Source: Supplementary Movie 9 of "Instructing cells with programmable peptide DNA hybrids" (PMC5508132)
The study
The authors attach peptides to an alginate-coated glass surface through complementary DNA strands, so that a peptide signal can be displayed (ON) or taken away (OFF) by adding soluble DNA, and test how cells respond. Here the cells are neural stem cells from newborn (P0) CD1 mouse spinal cord, grown as clusters called neurospheres.

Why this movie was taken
It is the second of two examples filmed after switching OFF the IKVAV signal, a short peptide from laminin-1. To switch OFF, a displacement DNA strand is added to release the peptide-DNA, and the surface is rinsed. Live phase contrast, one grey panel, no fluorescent markers, 20x lens, 37 °C. The label "IKVAV OFF" is printed in the frames. The printed clock runs from 16:00 to 50:00, apparently hours:minutes (34 h in total, as stated); what its zero refers to is not stated. The caption gives one image every 4 min, though the number of distinct frames suggests about 6 min. Scale bar 20 µm.

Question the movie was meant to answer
What happens to the neurosphere and the cells around it, in position, shape and arrangement, after the IKVAV signal is removed?

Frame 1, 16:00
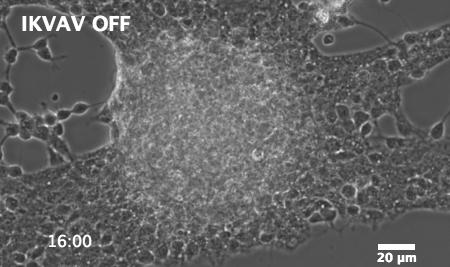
Neural stem cells from newborn mouse spinal cord normally hold together as neurospheres through cell-cell adhesion, largely cadherin-based in other work. On an adhesive surface they also grip the substrate, spread and migrate outward, so colony shape reflects a contest between substrate grip and cell-cell cohesion backed by actomyosin tension. Here the grip was supplied by IKVAV, a laminin-derived peptide thought to act at least partly through β1 integrins, tethered by DNA to alginate, which itself offers cells little to hold. Strand displacement removes the peptide without enzymes or scraping, so the movie asks whether spread cells stay put or regroup once that signal is gone.

At 16:00 the colony is still widely spread. A thick core, hazy because its cells overlap in depth, grades into a thinner sheet where individual rounded cell bodies stand out, and broad arms reach across bare substrate. Small cells with slender processes form chains and a cluster beside the core, bridging the gaps. The smooth, concave margin facing the largest gap suggests that the sheet is under tension and held at anchored points. Remaining adhesion probably comes from matrix the cells secreted or from residual peptide; one frame cannot tell whether retraction has begun, nor whether the process-bearing cells are neurons, glia or progenitors.

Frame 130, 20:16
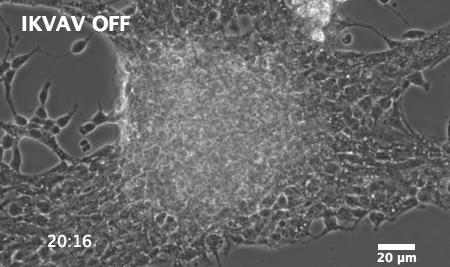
Over these four hours the colony does not collapse. The core keeps its position and approximate breadth, so cohesion has not yet overcome the remaining grip. What changes is the organisation around it: the sheet on the side away from the largest gap becomes streaked, its cells drawn out along the arms where rounded bodies stood earlier. The lower margin pulls in slightly between spiky, triangular cells. Actomyosin tension pulling between anchored points would probably produce this alignment, though directed migration along neighbours could too.

The small process-bearing cells are far more mobile. One leaves its neighbour, crosses about 20 µm of open surface behind a leading process and ends with a thin trailing process reaching back. Others briefly bridge cluster and core, then the bridge parts and cells settle at either end, while the strand below tightens around a triangular gap. Individual cells therefore still find traction without displayed IKVAV, probably on secreted matrix or residual peptide.

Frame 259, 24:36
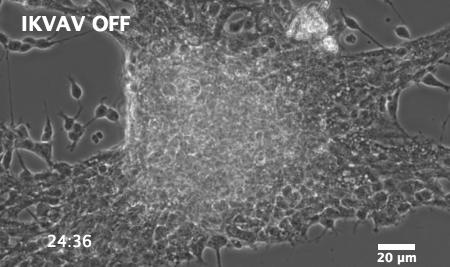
The colony remains spread more than four hours later, but the tension in it now shows more clearly at its free edges. The core margin facing the large gap pulls back by a few micrometres and straightens, and the strand beneath merges with the thick lower arm, leaving only a remnant of the triangular gap. Actomyosin contraction shortening a multicellular edge between anchored arms would explain this, though cells moving along the edge could contribute. Many cells near the lower margin now appear as packed, rounded bodies, so the earlier streaking has not spread through the whole sheet.

The small process-bearing cells keep exchanging partners. They line up between cluster and core around 22:28, then by 24:36 form a small island whose cell bodies stand clear of both. Above, a chain reaching toward the core regroups at its far end, leaving a long process extended. Cells probably pull toward whichever neighbours hold them, favouring small clusters where substrate grip is weak.

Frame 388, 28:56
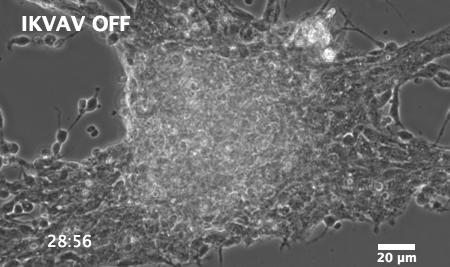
The colony still resists collapse, but its peripheral cells reorganise around a core that is building up rather than merely holding. The thick, hazy zone broadens by roughly a tenth and its taut margin toward the large gap hardly moves, as expected if sheet cells pile into the core. Along the lower flank, many of the packed, rounded bodies give way to a streaked sheet with a more ragged, spiky edge, so the streaking I described as limited at 24:36 is now wider. On the flank away from the large gap, spindle-shaped cells and open seams become visible, and bare surface begins to show at the upper edge. The cells there are probably being drawn into strands by tension between the core and distant anchors, although crawling or thinning of overlying cells could also expose them.

The small process-bearing cells rejoin larger groups. By 26:00 the island joins the lower arm to the pair beside the core, and the chain touches the core margin only around 26:44 to 27:08. Its end cell then sinks into that margin, the contact is lost by 27:20, and a short chain remains held by the arm. The cluster's upright cells have largely sunk into that arm. The rounded doublet nearby has no processes; it turns freely and wanders several micrometres back and forth, so it is probably only loosely attached, perhaps dead or dying, and says little about how cells pull.

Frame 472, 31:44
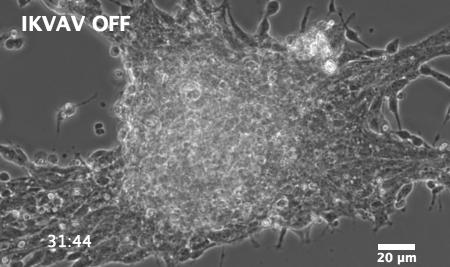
The colony is now giving up ground at its edges while its thick core stays put, as expected if tension is slowly winning where substrate grip is weakest. Along the upper edge, bare surface opens between pillar-like cells still attached to the core. The lower margin draws in by several micrometres, leaving spiky processes behind. On the flank away from the large gap, streaks become clearer and converge on the distant arms as a triangular opening widens between them. Cells there are probably condensing into tension-bearing cables, although coordinated crawling could contribute.

The chain lets go of the lower arm by 29:52 and gathers into a compact island with two opposed processes, then barely moves. Near the upper gap edge, elongated cells round into a doublet. Both changes suggest that cells losing a neighbour's hold shorten toward one another. Small rounded bodies now stud the core margin, perhaps cells loosening from a once-smooth edge; their fate is unclear.

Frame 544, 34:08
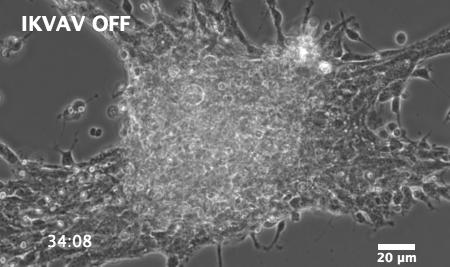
The colony keeps losing footholds along its upper edge while the core holds. Bare surface deepens between the pillar-like cells, and the core margin behind them draws back by several micrometres and straightens. Part of the lower margin also pulls in, leaving looped and straight processes outside. Both changes fit slow contraction against a few remaining anchors.

The streaks on the flank away from the large gap give way to packed rounded bodies and a ragged outer edge, so the cables I proposed at 31:44 are at best temporary. The thick strand across the nearby opening has become a triangular cell with a thin process, suggesting that some tension was released there.

Single cells remain changeable. Beside the upper arm, a spindle cell pulls free and becomes a smooth sphere by 33:44, through detachment, preparation for division or early death. The two-process island shifts a few micrometres toward the core. The doublet near the upper gap edge appears elongated again, so its rounding was probably reversible.

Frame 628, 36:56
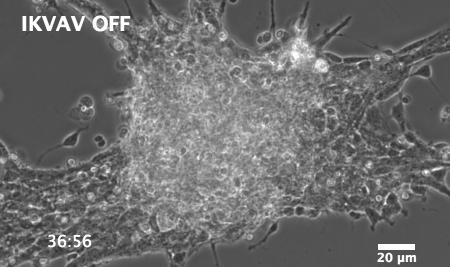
The core still holds, while the upper edge loses more footholds and pulls into a smooth concave arc. A pillar-like cell that crossed this gap merges with the retreating margin, and two cells at a neighbouring pillar's base now appear rounded. Contraction between fewer remaining anchors would produce this shape. On the opposite flank from the large gap, a strand becomes a continuous cable beside a smooth window, either bare surface or a very flat cell.

Single cells still generate traction. The spindle near the upper arm travels roughly 20 µm along its leading process and merges with the arm by 36:56, leaving a thin trailing process; this resembles neural-precursor migration, with the cell body following its process. A cell leaves the lower arm toward the island, still trailing a long process, whereas the island itself loses its processes and rounds up. The sphere beside the upper arm is gone by 34:32, probably detached, though its departure is not seen.

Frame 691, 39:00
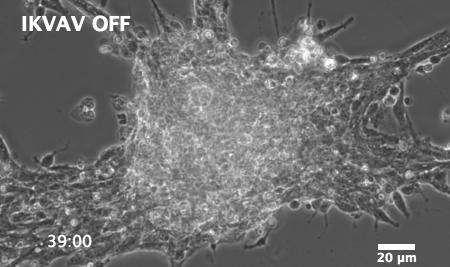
Cells around the colony are coming back to it while the core holds its position. The spindle beside the lower arm reverses, its body following its process back to the arm and shortening on the way. Neighbours probably now offer firmer grip than the open surface. The rounded doublet also drifts over about 15 µm to rest against the core margin by 39:00. It has no visible processes and keeps turning as it goes, so it is probably a loosely attached body carried or caught there rather than a cell crawling home.

On the flank away from the large gap, a cell at the window's upper corner divides. It rounds from about 37:30 and stays a smooth sphere for roughly an hour. The sphere then constricts at 38:40 into two smaller touching spheres, separate by 38:48 and still paired at 39:00. This is the expected course of mitotic rounding and cytokinesis, so at least one cell still proliferates without displayed IKVAV. Nearby, the triangular cell withdraws and rounds against the upper arm. Elongated cells and seams line the window, and part of the lower margin retreats a few micrometres, consistent with continuing tension.

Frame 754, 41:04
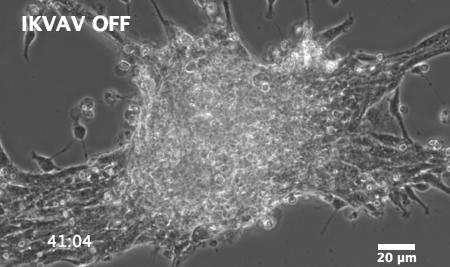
The colony keeps shortening its free edges while the core holds, but its cells still make both outward and inward moves. Beside the flank window, the two spheres lengthen and blend into the edge by about 40:00, as expected of daughters re-spreading after mitosis, which strengthens that reading. The window's curved wall then straightens into an oblique line facing a taut, bipolar cell, probably because contractile tension is carried between fewer anchors. Along the upper edge the broad pillar thins and a smooth arc meets it; on the lower margin, a spiky cell withdraws and rounds by 39:44.

A process-bearing cell leaves the lower arm by 39:44, and by 41:04 it bridges the island and arm with several processes. Another moves several micrometres outward from the core margin on a thin tether. My suggestion that neighbours simply offer firmer grip than open surface was therefore too general: some cells still find traction there, perhaps on secreted matrix. Streaking also strengthens in the lower arm, consistent with continuing tension or aligned crawling.

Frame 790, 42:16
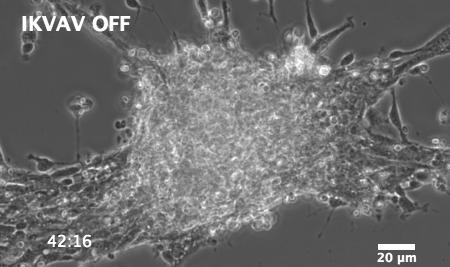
The colony's outlying cells now mostly shorten or rejoin groups, while the core stays in place. The bridging cell chooses the island: its body leaves the middle of the bridge, reaches the island by about 41:44 and flattens against it, leaving a long thin process to the lower arm. That is soma-following-process movement, probably helped by pull from island contacts, so the island recruits cells as the core does. The tethered cell that had moved outward ends as a small body near the core margin, making its excursion probably temporary.

Along the upper edge, the slanting band from pillar to core shortens and flattens, and rounded cells stand at the pillar's base, as expected when an anchor weakens under tension. Elongated cells on the lower margin beyond the core likewise shorten into compact bodies, though one re-extends spikes by 42:16. The flank's streaks again break into rounded bodies. Beside the upper arm, an oval cell now stands outside the edge, so detachment or outward crawling persists alongside regrouping.

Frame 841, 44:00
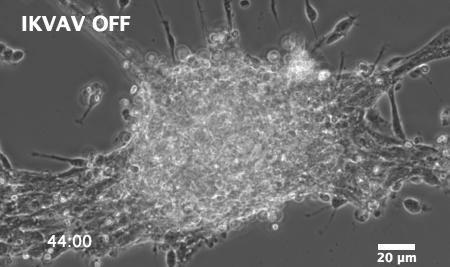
The colony now loses most of what remained of its upper sheet while the core below holds. Between about 42:00 and 43:20 the broad pillar gives way: its rounded cells sink toward the core edge and only thin stalks stay stretched toward the distant anchors. Tissue cover just outside that edge falls by about two fifths, faster than at any earlier time, as expected when the last broad anchor fails under tension.

Contacts elsewhere also break and reform. The island's long process withdraws from the lower arm; its thick end moves back from about 42:20 while a fine thread still reaches the arm at 42:48. By 42:52 the thread is gone and the island is compact. Tension probably broke a weak anchor. By 44:00 a new, shorter process reaches out, so the retraction was not a loss of motility.

A cell on the lower arm pulls its body back about 15–20 µm, leaving a long process outward. At the lower margin opposite, a spiky cell stands alone as an oval by 43:08, showing that cohesion does not retain every cell. The oval cell beside the upper arm instead returns to that edge, while thin spikes, either retraction fibres or new protrusions, stand out nearby. More smooth spheres line the core's upper edge; rounding could mean weakened adhesion, mitosis or early death.

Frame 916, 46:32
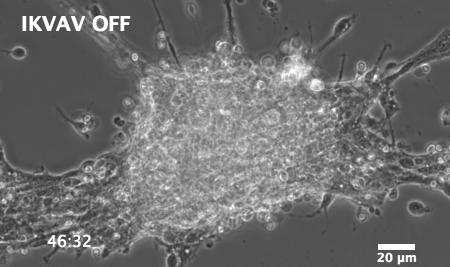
The colony keeps tightening around a core that holds its place, and the clearest change is cell movement along a bridge. Beside the flank window, a cell body appears at the lower end of the taut bipolar cell around 45:16. It climbs toward the upper arm and by 46:32 has drawn up beneath it as a broad triangular mass, leaving only a thin process to the lower strand. It probably used the bridging cell as a track, although the bridging cell's own cytoplasm could have shifted. The remaining window narrows to a small triangle.

The cell on the lower arm loses its long outward process by about 45:16, and the arm edge becomes a smooth arc continuous with the core. A similar concave arc forms on the lower margin, as expected from contraction between anchors. The island stays free but swaps its process for a longer one pointing away from the core, so probing persists without displayed IKVAV. The lone oval beyond the lower margin remains isolated.

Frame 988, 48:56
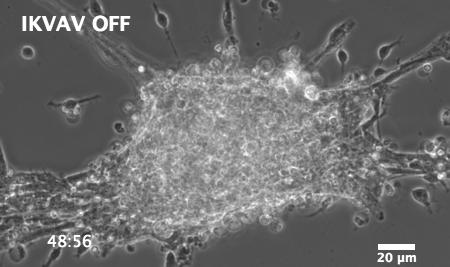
The colony now sends cells outward from its upper edge while the core holds its position, so migration is not only back toward the group. Thin spikes standing there acquire cell bodies by about 47:44. One body emerges beside the core and travels roughly 20 µm outward by 48:56, leaving a thin tail toward the edge. Two others advance shorter distances beside the upper arm, one of them largely stopping after 48:08. This is soma-following-process movement, so at least some spikes I left ambiguous at 44:00 were probably leading processes rather than retraction fibres. Secreted matrix or residual peptide could supply the traction.

Contacts remain reversible. The lone oval cell beyond the lower margin crosses to the flank's lower strand by 47:00, stays against it until about 48:12 and stands free again by 48:56. Tension still shapes the margins: the lower edge draws its spiky cell inward and becomes a smoother, straighter line, while the core margin facing the large gap straightens obliquely. Beside the flank window, the broad triangular mass thins into narrow strands, probably as its cytoplasm moves into the arm.

The island reorganises into a two-process form and shifts several micrometres away from the core. Near the large gap's far side, a process-bearing cell rounds by 47:20, again with unclear cause.

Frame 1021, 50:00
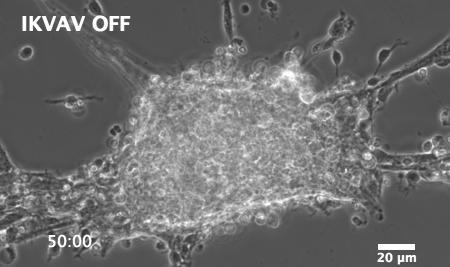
The colony ends the movie tightened but not collapsed. Its core still holds position while some outlying cells return to it. The cell that had travelled farthest from the upper edge reverses from about 49:04, its body retracing the path of its thin tail, and is lost into the core edge by about 49:40, so that migration was a temporary excursion. The two cells beside the upper arm, in contrast, stay outside with their tails still attached, so return is not the rule. The oval cell beneath the flank's lower strand comes back against that strand by 49:48, its second contact. Tension in attached processes or better grip on neighbours could drive both returns.

Beside the flank window, the lower strand condenses from separate streaks into a smoother, straighter cable, consistent with contraction between core and distant anchors. The elongated cell near the upper arm breaks its outline into a rounder outer mass and a slender inner body, perhaps two cells separating. The island flattens between opposed processes but stays free.

Over 34 hours without displayed IKVAV, cohesion and tension reshape margins and recapture many cells, yet remaining anchors, probably secreted matrix or residual peptide, keep the colony spread.

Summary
Neural stem cell colonies balance cell-cell cohesion and actomyosin tension against grip on the substrate. With displayed IKVAV removed, that balance shifted slowly toward cohesion. At 16:00 a thick core graded into a broad sheet. By 28:56 gaps were opening along the upper edge and the sheet was streaked, probably by tension between remaining anchors. By 44:00 the upper sheet had drawn back into a few stalks and isolated cells, losing ground fastest between about 42:00 and 43:20. By 50:00 the flank had condensed from a sheet into cables around the core. Tissue cover fell from about 81% to 59% of the field. Meanwhile the thick zone broadened by about half or more up to about 41:00, then levelled off, so cells were probably piling into the core; phase brightness is only a proxy for thickness. My frame-to-frame notes understated this cumulative change: the lower margin retreated 20 to 24 µm in places, and the upper edge at least 35 µm.

Single cells stayed active throughout, moving body-after-process, joining neighbours, and sometimes leaving and returning. One division occurred between about 37:30 and 40:00. Persisting arms and moving single cells show that some grip remained, perhaps through secreted matrix or residual peptide; neither was measured.

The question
After IKVAV removal, the core keeps its general position and thickens while the surrounding sheet withdraws toward it and condenses into arms. The colony becomes more compact with taut, concave or straight margins. Comparing 16:00, 39:00 and 50:00 shows this best. Nearby cells mostly shorten, round or rejoin groups, but some stay isolated, including the small island still free at 50:00. Regrouping is therefore substantial but incomplete.

The movie answers clearly what happens to position and shape, but only partly whether signal loss causes it. It contains no ON period, and its clock's zero is unknown. The study's companion movies make signal loss the likelier cause: a colony kept on displayed IKVAV filled its gaps over 18.5 hours (bare area about 8% to 2%), whereas the other switched-off colony withdrew as this one did (cover about 56% to 27%). These are single colonies at different stages, and contraction still cannot be separated from inward crawling.

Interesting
First, a bright clump at the upper edge moves inward by about 40 µm, but not steadily. It advances about 20 µm by 28:56, before much bare surface shows, stalls from about 34:00 to 41:00 while the upper sheet keeps shrinking, then advances again. If it is passive cargo, tissue flows inward before its edge lets go, so inward flow and edge loss are partly separate steps. Confidence is low to moderate, since the clump changes shape and could be living cells. Tracking added beads while applying blebbistatin would test this.

Second, cells leave the colony, and one returns, between 47:44 and 49:40, while two others stay outside, so traction persists without displayed IKVAV. Secreted laminin or fibronectin could provide it. The excursions are clear; the source is a guess. Matrix immunostaining, a residual-peptide assay and β1-integrin blocking would separate the options.

Third, one cell rounds at about 37:30, pinches into two at 38:40 and the daughters re-spread by 40:00, so proliferation continues. Confidence is high for this division and low for any effect of IKVAV. Smooth spheres at the late margin could instead be dying. A histone reporter, EdU and a caspase dye, compared between ON and OFF, would resolve this.

